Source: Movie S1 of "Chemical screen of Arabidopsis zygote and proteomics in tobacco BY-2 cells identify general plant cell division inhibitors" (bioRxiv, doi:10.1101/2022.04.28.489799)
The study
The authors culture Arabidopsis thaliana ovules, each holding a zygote, in vitro with compounds from two commercial libraries and examine zygotic cell division. They also use tobacco BY-2 cells and other plants.

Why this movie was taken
To follow living zygotes over time in the presence of selected compounds. Four panels, left to right as labelled: DMSO (solvent control), oryzalin (a known microtubule inhibitor), PD-180970 and PP2 (known in animals as inhibitors of the tyrosine kinases Bcr-Abl and Src, respectively). The zygotes (Columbia background) carry a dual-colour histone/PM marker labelling embryonic nuclei (histone) and plasma membranes. The colours are not stated in the text; green is presumably histone and magenta plasma membrane. Each frame is a maximum intensity projection, taken every 10 min. The printed clock (h:min from the first frame) runs from 00:00 to 20:00, 121 frames. Scale bar 10 µm.

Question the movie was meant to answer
How do the zygote's nucleus and cell boundaries behave over time under each treatment, and do the treatments differ?

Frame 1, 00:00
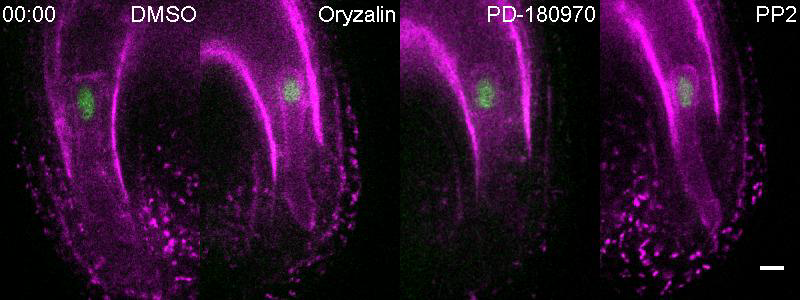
Each ovule holds one fertilised egg, the zygote, which is anchored at the micropylar end and points its apical tip into the endosperm-filled embryo sac. In Arabidopsis, the zygote normally elongates and moves its nucleus toward the tip, which is largely actin-dependent, then divides transversely into a small apical cell, founder of most of the embryo, and a long basal cell that forms mainly the suspensor. Microtubules support directional growth, build the spindle that separates the chromosomes, and form the phragmoplast that lays down the new wall. Oryzalin binds tubulin and blocks polymerisation, so it tests these steps directly. PD-180970 and PP2 are less predictable, because plants lack clear Src and Abl counterparts and their targets here are open.

All four zygotes are still single, undivided cells. Each has one histone-marked nucleus near the domed apical end, with no cross-membrane below it, and in the PP2 ovule the cell can be followed as a long tube toward the micropyle. Polarity is therefore already established. The nuclei are oval to round, without condensed chromosomes or a metaphase plate, which fits interphase. The DMSO nucleus is stretched along the cell axis and the oryzalin one is rounder, but single cells cannot show whether that is a drug effect. The strong membrane signal flanking each zygote probably belongs to the embryo sac boundary, and the scattered spots to plastid autofluorescence in maternal tissue.

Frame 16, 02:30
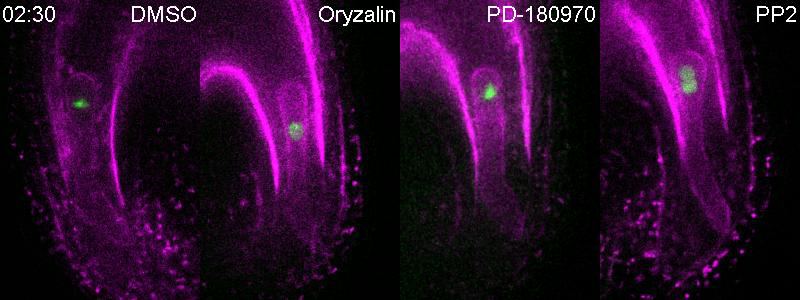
All four zygotes enter mitosis, but they part ways at different steps. The DMSO zygote keeps its long interphase nucleus until 02:20, then condenses its chromosomes into a flat transverse plate by 02:30, as expected at metaphase.

In oryzalin, chromosomes are compact by 00:20 and stay so, drifting, until about 01:40. From 01:50 they swell into one round nucleus without separating, and it moves about 15 µm basally. Without a spindle the cell probably slipped out of mitosis undivided.

The PD-180970 zygote condenses its chromosomes from 01:20, and they remain an irregular clump at 02:30, more than an hour later, without forming a plate. This suggests a faulty spindle and a checkpoint delay.

The PP2 zygote lines up its chromosomes on a transverse plate at 00:30–00:40 and has separated two sets by 00:50, so its spindle worked. Both nuclei reform, but by 02:30 they press together with no clear membrane between them, hinting that phragmoplast or cell-plate formation failed.

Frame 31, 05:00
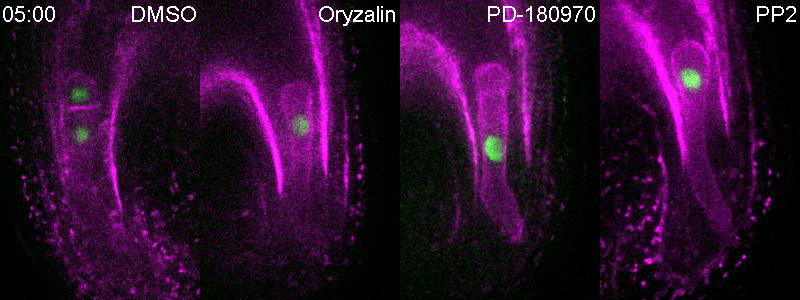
Only the DMSO zygote completes division. Its chromosome sets are apart by 02:50, and by 03:20 a transverse membrane lies between them, as expected from a phragmoplast guiding vesicles into a cell plate. Both nuclei then round up, and the basal one moves away from the new wall, leaving a short apical and a long basal cell.

The PD-180970 zygote keeps its chromosomes clumped until about 03:00. By 03:40 they have swollen into one large, lobed nucleus that has moved more than 20 µm basally, with no separated sets or cross-membrane. Like oryzalin, this looks like mitotic slippage after spindle failure, probably leaving doubled DNA, though a brief failed separation is possible.

In PP2, the two nuclei roll around each other and overlap. They look like one compact body in many frames, but two lobes reappear at 03:00 and 04:00, lying obliquely to the cell axis, so the compact outline at 05:00 is more likely superposition than fusion. With no cell plate between them they share one cytoplasm, which strengthens the case for failed cytokinesis. The dome around them also widens.

The oryzalin zygote stays undivided with one round nucleus, showing no new mitosis.

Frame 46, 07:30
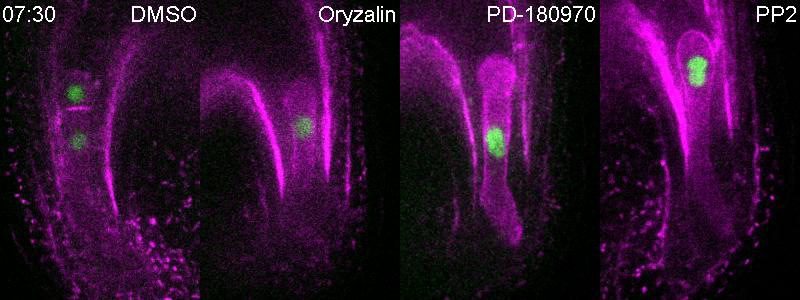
The PP2 zygote is binucleate. Two lobes are visible by 05:20, they overlap around 06:20, and by 07:30 they line up along the cell axis, still touching. This changing arrangement suggests that the pair keeps turning within one shared cytoplasm, perhaps carried by actin, although a single deeply lobed nucleus remains possible. No membrane has formed between them, so chromosome separation without cytokinesis remains the best explanation.

The PD-180970 zygote keeps one large, lobed nucleus in its basal half, with no new mitosis or wall, while its apical dome broadens slightly. The cell therefore probably keeps expanding despite failed division. The oryzalin zygote also holds a single round nucleus.

In DMSO, the wall persists and both daughters stay in interphase. The basal nucleus moves slightly farther from the wall, consistent with the two cells becoming different.

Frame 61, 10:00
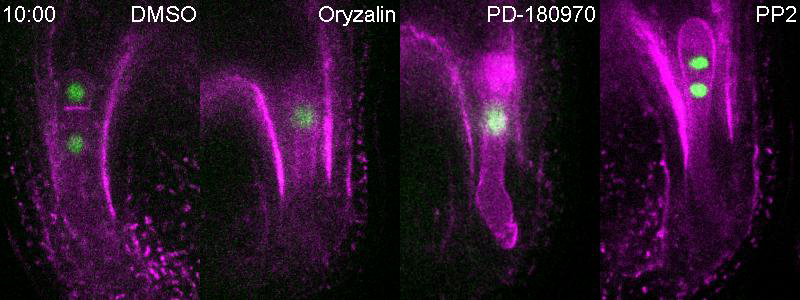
The PP2 zygote enters a second mitosis without ever having divided, and this settles its state. Its two round nuclei move apart along the cell axis from about 08:20, with no membrane between them, and shrink at 09:30 as their chromatin condenses. By 09:40 both have been replaced by a single transverse metaphase plate, about 10 µm across against 7 µm in the first mitosis, and by 09:50 two compact chromosome sets lie above and below that position. The nuclei therefore shared one cytoplasm, cycled in synchrony and evidently pooled their chromosomes on a common spindle, so the lobed-nucleus alternative no longer holds. Each new set is probably tetraploid. Nine hours after the first separation, replication and spindle function continue under PP2, which places the first defect at cytokinesis. Whether a cell plate forms this time is not yet clear.

The PD-180970 zygote becomes club-shaped: at 08:00 its tip is about 17 µm wide on a 12 µm neck. Its nucleus drifts about 9 µm back apically without condensing. The oryzalin zygote remains uninucleate, and both DMSO daughters remain in interphase.

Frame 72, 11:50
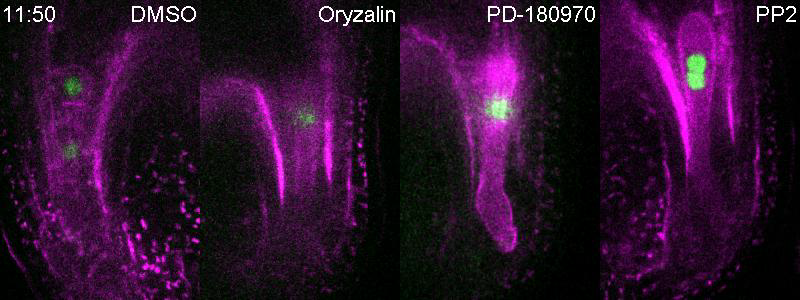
The PP2 zygote fails cytokinesis a second time. Its two chromosome sets swell into round nuclei by 10:40, then drift back together and are pressed against each other by 11:50, with no membrane between them, although the plasma-membrane marker outlines the cell's dome clearly. A cell plate arose within about 30 minutes of separation in DMSO, so this is not simply too early. The defect therefore recurs after a working spindle, which points to the phragmoplast or to vesicle delivery and fusion at the plate. With no wall to part them, the nuclei are probably drawn back together by the cytoskeleton; contact does not show fusion.

The PD-180970 zygote probably enters mitosis again. Its nucleus shortens from about 12 to 9 µm along the cell axis between 11:00 and 11:20 and becomes a bright, irregular body, with no change in focus to explain it. This comes about ten hours after its first condensation. No plate or separated sets form.

The oryzalin nucleus shrinks abruptly at 11:40 into a smaller, patchy body, which may be the start of another condensation.

In DMSO, the basal nucleus moves a little farther from the wall, and neither daughter divides.

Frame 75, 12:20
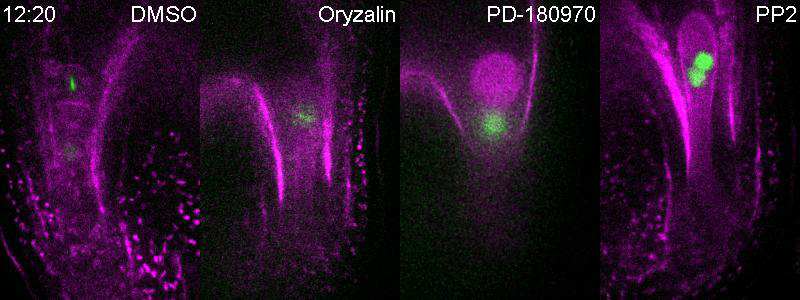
The DMSO apical cell enters its own mitosis and turns its division axis by about 90°. Its nucleus is still round at 12:10; by 12:20 its chromosomes form a thin metaphase plate parallel to the embryo axis. The spindle therefore lies crosswise and should give a longitudinal wall, the usual next division in Arabidopsis embryos, about ten hours after the zygote's own metaphase. The basal nucleus stays round and uncondensed, so the daughters are not in step here; it looks dim because the very bright plate resets the display range.

The PD-180970 zygote leaves its second condensation without dividing. Its chromosomes are compact at 12:00; at 12:20, in a similar focal plane, they form a larger, softer body that has moved about 8 µm basally. The first failed mitosis ended the same way, with swelling and a basal shift, so this is probably a second slippage. The tip above is a broad, rounded bulb.

The PP2 nuclei stay in contact while the pair tilts and overlaps, with no membrane between them, about two and a half hours after the second separation. The oryzalin histone signal remains small and clumpy, which favours condensed or partly condensed chromosomes.

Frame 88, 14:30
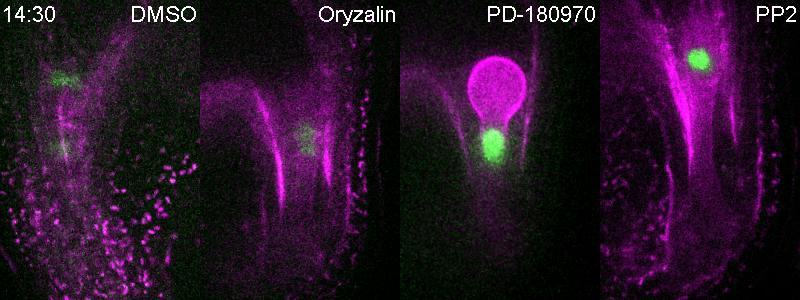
The DMSO apical cell completes chromosome segregation crosswise. Its plate has split into two side-by-side sets about 9 µm apart by 12:30, which round into sister nuclei by 13:00, as expected from the crosswise spindle. Focus is too soft to confirm the longitudinal wall between them. From about 13:10, lengthwise lines and a short transverse line appear below the first wall. The basal cell still shows one nucleus and no mitosis, so these are more likely cell outlines coming into view than a new division.

The PD-180970 zygote completes its exit from the second condensation: the body moves on basally to the neck by about 12:40 and from 14:10 is a smooth, oval, single nucleus about 15 µm long. The tip swells further into a balloon, suggesting that it can no longer confine expansion, perhaps through disturbed cortical microtubules. No membrane separates it from the nucleus.

The PP2 nuclei turn end to end by 13:50, then overlap as one body by 14:30.

The oryzalin signal is again small and bright at 13:30–13:50, then becomes one larger, lobed nucleus that has shifted basally by 14:10. This resembles its first slippage and is probably a second one, though the signal is weak.

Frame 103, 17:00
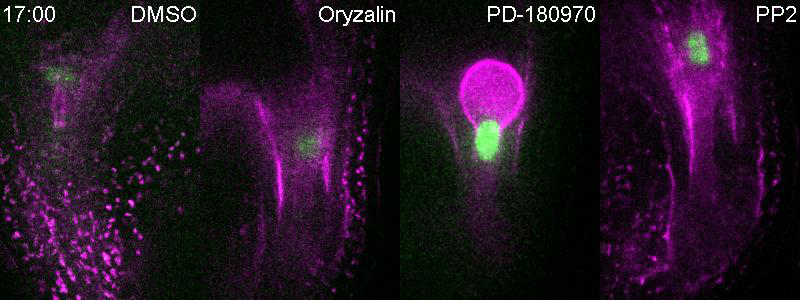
The PP2 zygote shows that its nuclei did not fuse. The single body at 14:30 resolves into two lobes along the cell axis by 15:40, and two touching nuclei remain at 17:00. They have stayed together for about seven hours since the second separation with no visible membrane between them, so cytokinesis has failed rather than lagged, and no third mitosis has begun.

The PD-180970 zygote keeps inflating its apex slowly, with the bulb widening by roughly a tenth, while its smooth, single nucleus lengthens from about 15 to 17 µm, moves slightly apically and fills the neck by 16:10. A growing nucleus fits another round of DNA replication after slippage, although the saturated signal cannot measure DNA. The neck itself stays about 12 µm wide, which may hold the nucleus there.

In DMSO, the sister apical nuclei remain side by side in interphase. Paired membrane lines beneath them probably outline the upper basal cell; the basal nucleus is too faint to judge for division. The oryzalin nucleus wanders back and forth by several micrometres but remains single, without a new condensation.

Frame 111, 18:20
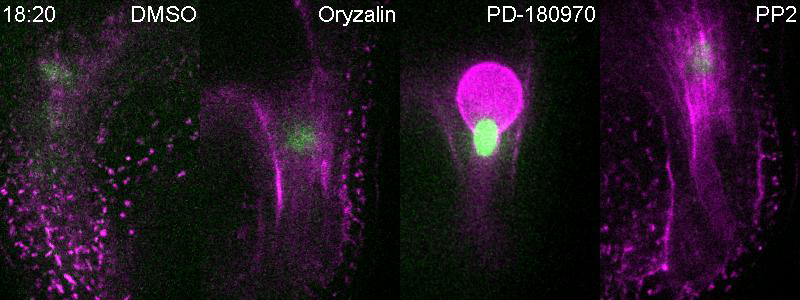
The PD-180970 zygote has nearly stopped ballooning: its bulb stays about the same width after hours of slow swelling, so the wall may now be balancing turgor, or growth may be running down. The plasma-membrane signal evens out across the bulb, with less contrast between rim and interior. This could mean more membrane or internalised marker, but more of the curved surface entering the projection is as likely. Its single, smooth nucleus edges apically against the base of the bulb, without condensing.

In PP2, histone signal fades gradually while lengthwise membrane streaks strengthen over the nuclei. The two lobes become hard to separate, but no compact plate or separating sets appear. This gradual fading fits a shift in focal depth better than a third mitosis, and the streaks probably mark lateral boundaries rather than a new cell plate.

The oryzalin nucleus drifts slightly apically and remains single. The DMSO apical nuclei are too faint to resolve well, but show no new mitosis.

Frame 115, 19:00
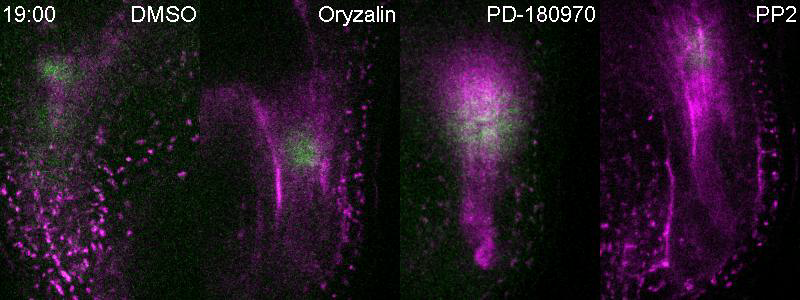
Little changes in the cell cycle: no zygote or embryo shows a clear mitosis or a new cross-membrane. The PD-180970 zygote keeps its apical balloon and a single smooth nucleus. At 18:50 that nucleus is slightly rounder and a little farther into the bulb's base than at 18:20, so it is probably leaving the narrow neck that was squeezing it. The apparent spreading of its histone signal at 19:00 is focal blur, not chromatin dispersal. The deeper focus also shows the basal part of the cell as a narrow stalk, so swelling is concentrated at the tip, where wall expansion is normally most active. The bulb is no longer widening clearly.

The oryzalin nucleus drifts basally, reversing its recent apical shift. If microtubules are still depolymerised, actin or cytoplasmic flow could account for this wandering without sustained direction.

The PP2 nuclei are too faint to separate, leaving their number open now. The DMSO apical nuclei remain dim, with no visible condensation.

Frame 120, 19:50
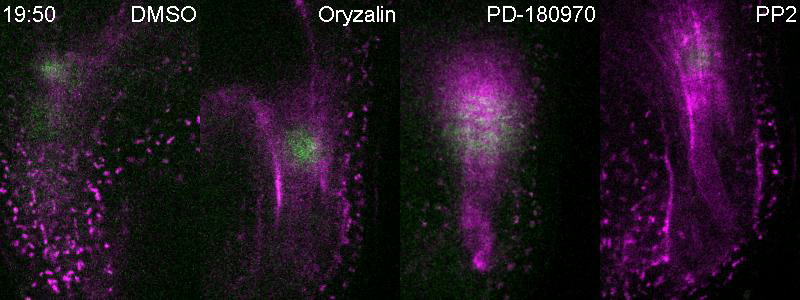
No zygote or embryo visibly changes its cell-cycle state over these 50 minutes, but only some can be judged. The oryzalin zygote keeps one round nucleus, which moves only slightly apically. It is large and diffuse, as expected in interphase, and has not condensed again since its probable second slippage around 14:00.

The PD-180970 zygote has drifted out of focus. Its bulb outline and nuclear shape are lost in blur, so neither the size of the balloon nor the state of the chromatin can be read; only the stalk and diffuse histone signal near the base of the bulb remain recognisable. A new condensation could begin unseen here.

In PP2, the basal part of the zygote remains a smooth tube curving toward the micropyle, with no visible cross-membrane, which fits an undivided cell. Faint histone signal persists at its apical end, but the number of nuclei stays unresolved. The DMSO apical nuclei remain dim, without visible condensation, and faint signal below them probably comes from the basal lineage.

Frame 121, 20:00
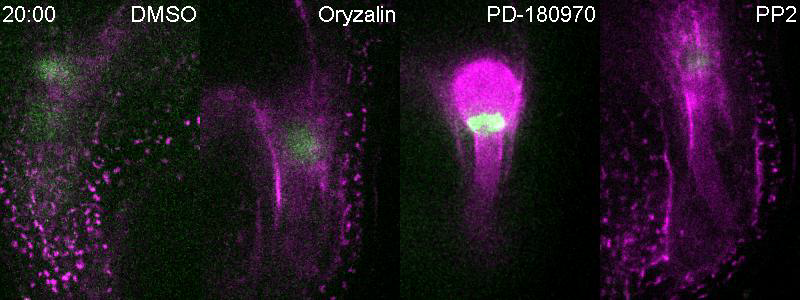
The undivided PD-180970 zygote ends with its one histone-marked body lying as a broad, transverse band where the balloon meets the stalk. The band is about 17 µm wide and 10 µm along the cell axis, wider than the 12 µm stalk and notched on its basal side. At the last clear view, 18:50, the nucleus was a smooth oval about 16 µm long, lying a few micrometres more basally. Restored focus explains much of the sudden brightness but not the change of shape. The chromosomes may be condensing for a third time, about eight to nine hours after the second condensation, or an interphase nucleus may be flattened as it moves into the wider base of the bulb. One saturated frame cannot decide, and no separated sets are visible.

Membrane signal outlines the stalk's sides but fills the bulb evenly, so internalised marker remains possible alongside projection and saturation. No cross-membrane is resolved.

The oryzalin zygote still holds one nucleus, PP2 shows no new wall, and the DMSO embryo is unchanged. Only DMSO showed a completed zygotic division, although each treatment is represented by one cell.

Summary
The zygote normally builds a spindle, separates its chromosomes and lays down a transverse wall, giving daughters with different fates. The DMSO zygote did this: metaphase at 02:30, chromosomes apart at 02:50, new membrane by 03:20. Its apical cell then formed a crosswise plate at 12:20 and separated its chromosomes by 12:30; soft focus hid any longitudinal wall.

The other three never visibly divided. In oryzalin, chromosomes stayed compact from 00:20 to about 01:40, then swelled into one nucleus, probably by mitotic slippage. In PD-180970, clumped chromosomes (01:20–03:00) similarly became one large, lobed nucleus by 03:40, and the apex later ballooned on a narrow stalk. Both probably condensed and slipped a second time: PD-180970 at about 11:20–12:10, oryzalin, less clearly, between 11:40 and 14:00. In PP2, chromosomes separated by 00:50 without a wall. The two nuclei later pooled their chromosomes on one plate (09:40) and separated again (09:50), still without a wall; two touching nuclei remained at 17:00.

Cell cycling and growth thus continued after division failed.

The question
The treatments differ. DMSO gives two nuclei parted by a membrane (07:30). Oryzalin and PD-180970 leave one visible nucleus and no wall, after compact chromosomes failed to separate, which suggests spindle failure. PP2 separates chromosomes twice but forms no visible wall (00:50, 09:50, 12:20), which places its defect at cytokinesis.

The movie answers partly. The first divisions are clear, but each treatment is one cell, and later blur hides the final nuclear state in DMSO and PP2. A brief failed separation in PD-180970 is not excluded, and its band at 20:00 could be a third condensation or a flattened nucleus. Microtubules are unlabelled here, and no drug target is shown. In the study's tubulin movie (Movie S2), another PD-180970 zygote has diffuse tubulin with no clear cortical array or spindle, whereas a PP2 zygote forms a spindle.

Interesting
1. *Cycle timing without division.* PP2's successive separations lay nine hours apart, DMSO's zygotic and apical metaphases about ten, PD-180970's two condensations about ten, and oryzalin's perhaps eleven. The cycle may wait for neither a wall nor chromosome separation. The PP2 and DMSO timings are clear; the second condensations in the other two are probable, and each is one cell. Test: time many zygotes with S-phase and mitotic reporters, and count centromeres to check ploidy.

2. *Ballooning in PD-180970.* The tip widens from about 13 to 25 µm while the neck stays near 12 µm (02:30, 08:00, 17:00). Swelling is certain; disturbed cortical microtubules are a likely but unproven cause, and toxicity or turgor could contribute. Oryzalin shows a mild club by 04:00 before its outline fades, and in Movie S2 its tip swells clearly, so the effect is probably not specific to PD-180970. PP2's dome also widens, from about 11 to 15 µm by 06:00. Test: image tubulin and cellulose, compare doses, and wash the drugs out.

3. *Paired nuclei in PP2.* The separated nuclei return to contact and turn, yet stay distinct for hours. Cytoskeletal pulling is plausible but unproven, since confinement could suffice. Test: track them with actin and tubulin reporters, with and without latrunculin, using a nuclear-envelope marker to exclude fusion.

